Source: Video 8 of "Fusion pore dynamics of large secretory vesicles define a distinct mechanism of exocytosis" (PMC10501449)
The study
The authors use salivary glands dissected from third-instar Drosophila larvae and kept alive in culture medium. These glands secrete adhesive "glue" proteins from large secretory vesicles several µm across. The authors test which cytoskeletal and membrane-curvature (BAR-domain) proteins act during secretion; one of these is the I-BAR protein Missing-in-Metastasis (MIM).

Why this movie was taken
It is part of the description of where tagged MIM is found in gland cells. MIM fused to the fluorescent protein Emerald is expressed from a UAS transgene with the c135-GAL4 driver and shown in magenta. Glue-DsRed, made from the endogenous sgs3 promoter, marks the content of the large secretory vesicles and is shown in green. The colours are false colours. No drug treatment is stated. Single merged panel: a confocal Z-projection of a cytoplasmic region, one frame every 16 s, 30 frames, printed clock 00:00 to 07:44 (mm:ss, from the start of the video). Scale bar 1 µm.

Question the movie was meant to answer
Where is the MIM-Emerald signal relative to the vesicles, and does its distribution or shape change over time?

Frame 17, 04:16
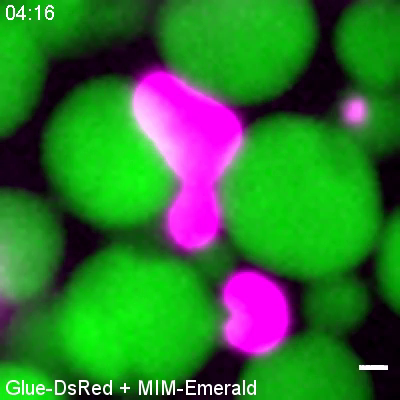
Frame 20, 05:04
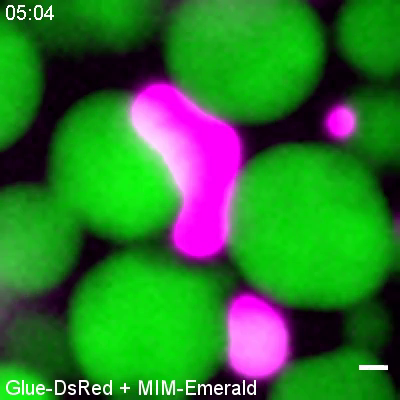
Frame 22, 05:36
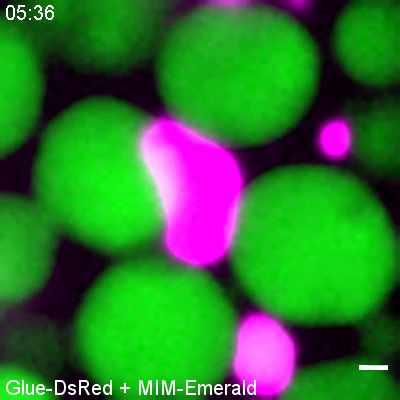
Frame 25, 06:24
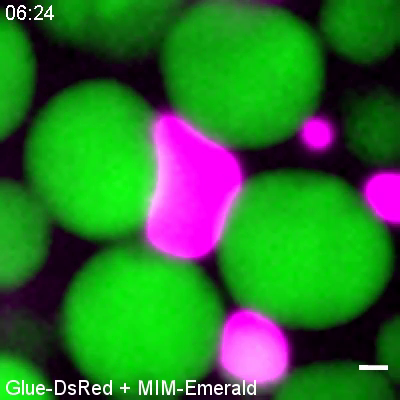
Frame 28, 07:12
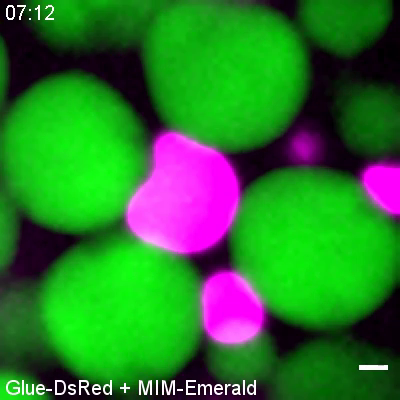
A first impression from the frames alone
Two micron-scale MIM bodies coalesce, then take minutes to become compact. Frames: bright edges about half a micron apart at 03:44–04:00 are joined by a smooth neck just over 1 µm wide at 04:16 and nearly 2 µm at 04:32. The joined body stays continuous and shortens from about 6 µm to a compact mass about 4 µm across by 07:44. Established knowledge: coalescence followed by rounding is typical of liquid-like condensates, but membrane compartments can also fuse. Inference: MIM-Emerald may form a viscous condensate in the cytoplasm. The background mentions no such state for this I-BAR protein. Fast neck growth with slow rounding suggests that packed vesicles slow the relaxation. Emerald loses fluorescence in acid, so the bright interior also argues somewhat against an acidic lysosomal lumen. Overexpression could cause the whole behaviour.

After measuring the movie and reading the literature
Two MIM protein blobs merge and round up
In one event, two blobs of tagged MIM protein in a fly salivary gland cell join within one 16-second frame and become compact over about three and a half minutes, a liquid-like merging that the source paper itself shows and describes.

The decisive tests for a liquid state, FRAP, a membrane marker and separate z-slices, could not be run on these movies, and the paper contains no mention of FRAP. What is seen is one merger, 1 of 1 followed.

Two MIM bodies approach in the passage between glue vesicles. The gap is 0.34-0.55 µm in frames 15-16, depending on threshold, and closed in frame 17. The neck is 1.1 µm wide at 04:16 and 1.8 µm at 04:32. The joined body shortens from 6.3 to 4.1 µm, and its aspect ratio falls from about 2.1 to 1.08 by 07:44. Blur from the two edges is enough to explain the dim valley in frames 15-16, although frame 14 has some extra haze. The middle body came partly from out of focus, so a hidden link outside the projected slices stays possible.

Some measurements go against a simple droplet account. Projected area is not conserved: it falls 13% before joining, rises 9-13% across it and falls 18% afterwards. Rounding is not one exponential over the full period. About 88% of pixels are saturated, so internal mixing is invisible.

The reader suggested that packed vesicles slow the rounding. The body was already elongated for four minutes before joining (mean aspect ratio 1.69), and the two largest drops afterwards fall in intervals with strong neighbour motion. But across intervals, three of four correlations with neighbour motion were null; only absolute shape change after the merger was positive (rho 0.59, p 0.03, uncorrected, 13 intervals). Cause and effect could also run the other way. I regard this part as unproven.

A liquid-like condensate is still the best reading. One body in Video 9 deforms and re-rounds, without any merger. The paper's stills show merging and splitting. Clusters appear with a second tag but not with I-BAR-Emerald, which argues against the Emerald tag as the cause. Fusing membrane compartments and an overexpression effect remain open.

The finding is already in the source paper. The Video 8 legend says the cluster merges with another; the Results say clusters often merge or divide; the Discussion calls them liquid-like and proposes phase separation. Figures S5, 6 and 8 add nothing on merging, and keyword searches of the review history found nothing on it. Endophilin, another BAR protein, has published coalescing droplets. What is left is a time course of one event.

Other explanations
1. Fusing membrane-bound compartments (15%): could also neck and round; not excluded by any test here. Dependence of the clusters on sequence outside the I-BAR domain is compatible with either. 2. Gel or solid aggregates pressed together (5%): against it, the concave waist disappears and the body compacts; a soft gel is harder to exclude. 3. Projection artefact or one object from the start (5%): the middle body enters from out of focus and frame 14 has excess haze, but in frames 15-16 the valley is explained by blur alone. 4. Emerald self-association: argued against by clusters with mScarlet and none with I-BAR-Emerald; Emerald alone was not found as a control. Overexpression is compatible with the best reading and untested. 5. Material viscosity, not packing, as the cause of slow rounding: not separable; the neighbour-motion tests mostly fail to support packing.

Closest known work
PMC10501449 (source; opened, passages and figures): nearest; same movie, same merging and liquid-like reading. Left over: the neck and aspect-ratio time course of one event. PMC9418313 (opened, passages): the BAR protein endophilin forms droplets in vitro that coalesce over minutes, tested with FRAP; different protein and setting. PMC11480336 (opening of abstract only): I-BAR protein IRTKS condensates in heterochromatin. PMC9904764 (opening only): phase separation of F-BAR Cdc15 in yeast. PMC11574006 (opening only): confinement deforms nuclear condensates and makes them coalesce. PMC12839969 and PMC11615175 (opened by keyword): no match for condensate or phase separation.

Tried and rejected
Single-exponential rounding: from frame 17, tau 117 s, rms 0.167, worse than a line (0.116); from 18, 0.124 against 0.094; from 21 it is better (tau 66 s, 0.077 against 0.095). No viscosity or capillary velocity is reported. Green-contact fraction around the body (0.43-0.75) did not follow compaction clearly. Neighbour motion by optical flow: one of four correlations positive, uncorrected. My first statements that area was roughly conserved, and that vesicle shifts explain the compaction steps, are withdrawn. Internal brightness and mixing: not measurable because of saturation, so the reader's acid-lumen argument from bright interiors is weak. Pale areas are overlap with green vesicles in projection (inference).

